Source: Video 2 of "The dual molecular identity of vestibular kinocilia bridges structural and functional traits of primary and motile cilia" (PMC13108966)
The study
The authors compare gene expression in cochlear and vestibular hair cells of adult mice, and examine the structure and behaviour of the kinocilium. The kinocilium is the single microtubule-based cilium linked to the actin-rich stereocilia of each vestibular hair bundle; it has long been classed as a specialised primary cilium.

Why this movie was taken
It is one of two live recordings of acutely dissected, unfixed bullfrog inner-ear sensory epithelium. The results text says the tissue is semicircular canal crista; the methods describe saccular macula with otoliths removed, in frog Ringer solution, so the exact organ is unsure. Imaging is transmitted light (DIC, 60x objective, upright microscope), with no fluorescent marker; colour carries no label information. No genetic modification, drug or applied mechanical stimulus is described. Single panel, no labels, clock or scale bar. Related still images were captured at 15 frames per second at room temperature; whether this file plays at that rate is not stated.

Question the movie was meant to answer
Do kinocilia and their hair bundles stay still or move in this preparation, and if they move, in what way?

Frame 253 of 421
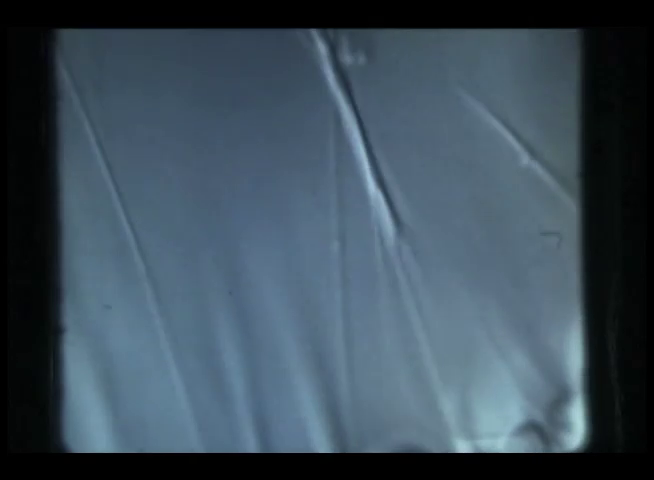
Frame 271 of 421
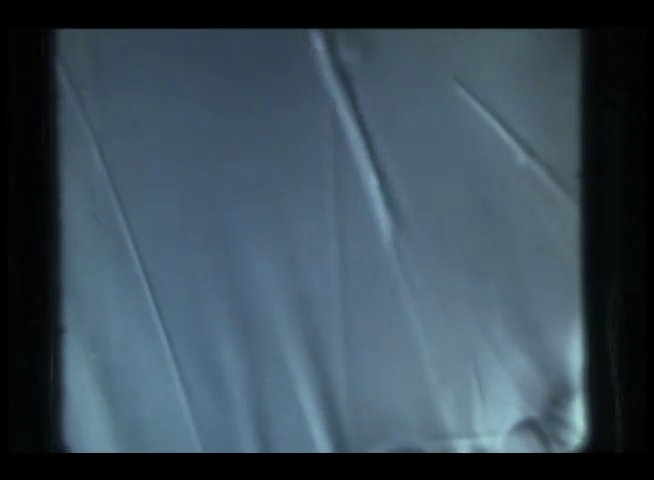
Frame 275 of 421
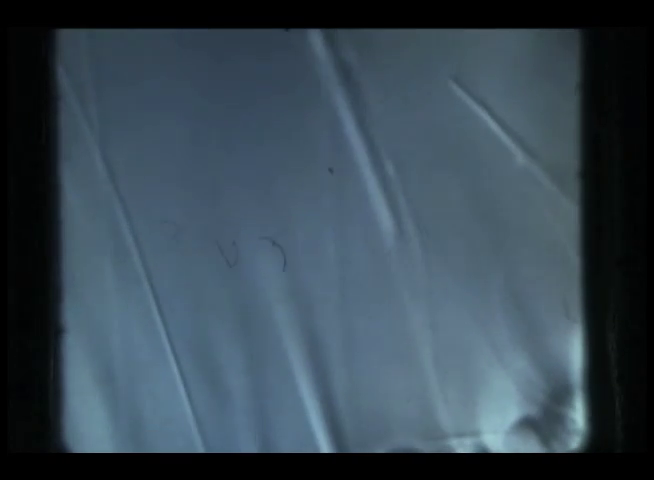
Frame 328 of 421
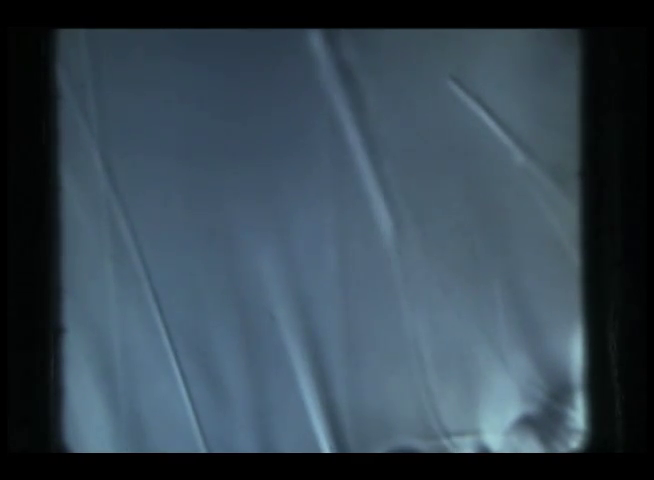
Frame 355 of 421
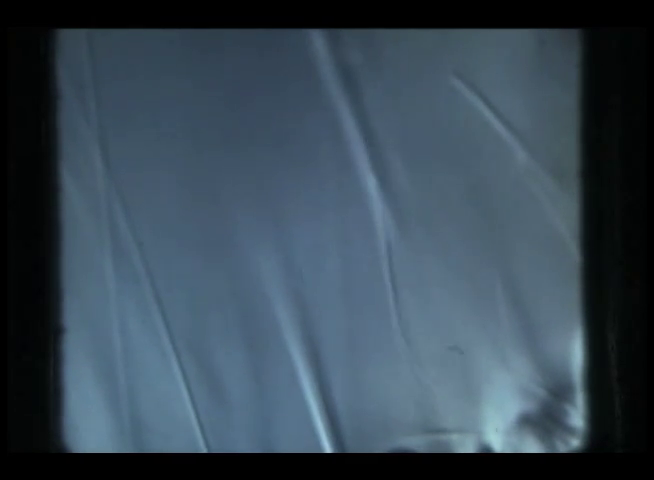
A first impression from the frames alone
The bend appears first at the tissue end and travels outward, with opposite bends possibly present together. Seen: the far-side strand is a short piece beside the tissue (271, 325), a bowed strand further out (313), and a line reaching up beside the shaft (337, 349, 275). In 275 and 349 the upper part lies out beside the shaft while a soft line lies lower and back toward the starting side. On departure from the deep curve the tissue end is lost first (355, 397, 409). Established: bends in most motile cilia run from base to tip. Inference: a travelling wave about as long as the visible cilium would suit an internally driven axoneme better than a rigid rod rocked at its base. Tilt through the focal plane, or a separate static strand supplying the lower line, could mimic the sigmoid shape.

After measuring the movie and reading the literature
Hair-cell cilium bends mostly travel base to tip
In a live frog inner ear, the one beating cilium in view left its curved pose from the tissue end first in 30 of 30 beats, and briefly in each beat its lower and upper parts were bent opposite ways, as in a sperm tail; what drives the motion was not tested.

The tests that would settle the cause cannot be run here: there is no dynein or ATP block, no depth information and no non-beating control movie. One measurement also went against a simple wave, on the return leg, described below. All counts come from one strand in one cell.

The kinocilium of a vestibular hair cell is usually thought of as a passive rod linking the hair bundle to the overlying gel. Here one thin strand, taken to be a kinocilium from the authors' labels, beats beside a thick, blurred shaft. The first reader thought the bend appears at the tissue end and moves outward, perhaps with opposite bends together.

One frame in five is a repeat, leaving 337 unique frames. When the strand leaves its deep curve, the tissue end goes first in 30 of 30 beats, at about one frame per 100 pixels, whatever threshold is used. On the far side the moving crest climbs outward in 28 of 30 beats, with a modest margin over a random-phase null.

The return is less simple. Taken over the whole measured path it also runs outward in 29 of 30 beats, but that comes from the lower part. In the outer rows alone the order is mostly reversed: at the middle threshold only 5 of 29 scored beats run outward. The outer strand travels less and overlaps the shaft, so a fixed measuring path may meet it early, or depth or tethering may be involved; this is untested.

The opposite bends needed care. A motionless strand lies along the soft lower line, so the S seen by eye is partly two objects. After removing what stays constant over a beat, moving upper and lower parts still share a frame in 13 of 13 late beats and, using a template from other beats, above every control in 17 of 17 early beats, two weakly. The junction is weak, so one continuous filament is inferred.

Video 1, apparently the same cell, shows an outward slow stroke in 10 of 10 beats; a second timing measure there was not significant. A rigid rod and bulk vibration are unlikely. A passive whip is not excluded: in this movie the excursion shrinks outward, in Video 1 it does not, and nearby structures move slightly with the beat.

The paper already calls the motion flagella-like and shows curved stills in Figure 7B; the commentary calls it whip-like. Neither gives direction or lag in what I read. Two older frog and eel papers could not be opened and may. This is a real measurement of mostly expected behaviour.

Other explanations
(a) Passive whip driven from the base or by the bundle: about 20%. For: it also lags outward; Video 2 excursion shrinks outward; the thick shaft shifts 1-2 px and the surface line about 1 px with the beat, mostly just above their nulls. Against: travel does not decay outward in Video 1. Not excluded.
(b) Rigid rod rocked at its base: under 2%. Against: lag and opposite curvature.
(c) Tilt through the focal plane: about 7% as the whole explanation. For: low fast-leg contrast; the reversed outer return could reflect depth or a three-dimensional beat. Against: the crest changes position, not only contrast; row contrast bias would give departure and arrival opposite signs, yet both are outward over all rows. In the outer rows the signs are in fact opposite, so there this rival stays open.
(d) Static strand making the S: true for part of the soft line; about 5% as the whole, since the moving part survives subtraction and appears only at the right phases. Two moving strands rather than one is not excluded, because the join is weak.
(e) Bulk flow, vibration or film jitter: about 1%. Left rods move under 0.1 px in x, tissue corner within its null in x; the right rod does move 2.8-3.5 px, slightly above null (2.3-2.7).

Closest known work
Nearest opened: PMC13108966 (source, passages) and its Insight commentary PMC13143272 (read in full), which says 'whip-like motion characteristic of motile cilia' and 'flagella-like'. Same: the movement and its flagella-like character. Left as new: per-beat lag along the strand, opposite bends in one frame, and the reversed outer return.
PMC12190475 (preprint, passages): same claim, 'approximately 10 Hz'.
PMC3555896 (abstract read in full): zebrafish otic vesicle, kinocilia immotile, some other cilia motile.
Flock 1977 and Rüsch & Thurm 1990 (frog and eel): not found in the open collection, not read; cited by the source for flagella-like beating, the latter only in deteriorating tissue. They may already describe base-to-tip bends.
PMC9536576 (abstract seen in search, not opened): base-to-tip is the rule outside trypanosomes.

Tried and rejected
My first draft said bends travel outward on both legs; the outer-row test went against that for the return, and the claim is narrowed. Raw-frame judgement of the sigmoid was rejected because a static strand underlies it. A mixture of poses in the average was rejected by single-frame scoring. A wavelength equal to the visible cilium was rejected. Amplitude decay was not decisive: it differs between the movies. Correlation between upper and lower scores across beats was not significant (rho 0.31, p=0.30) and is not used. Dense tracking of the fast leg in Video 1 failed. Absolute frequency is not fixed: at 24 unique frames per second the beat would be 2.2-2.8 Hz, at 15 it would be 1.4-1.7 Hz, both below the stated 5-10 Hz, but the capture rate is unknown.

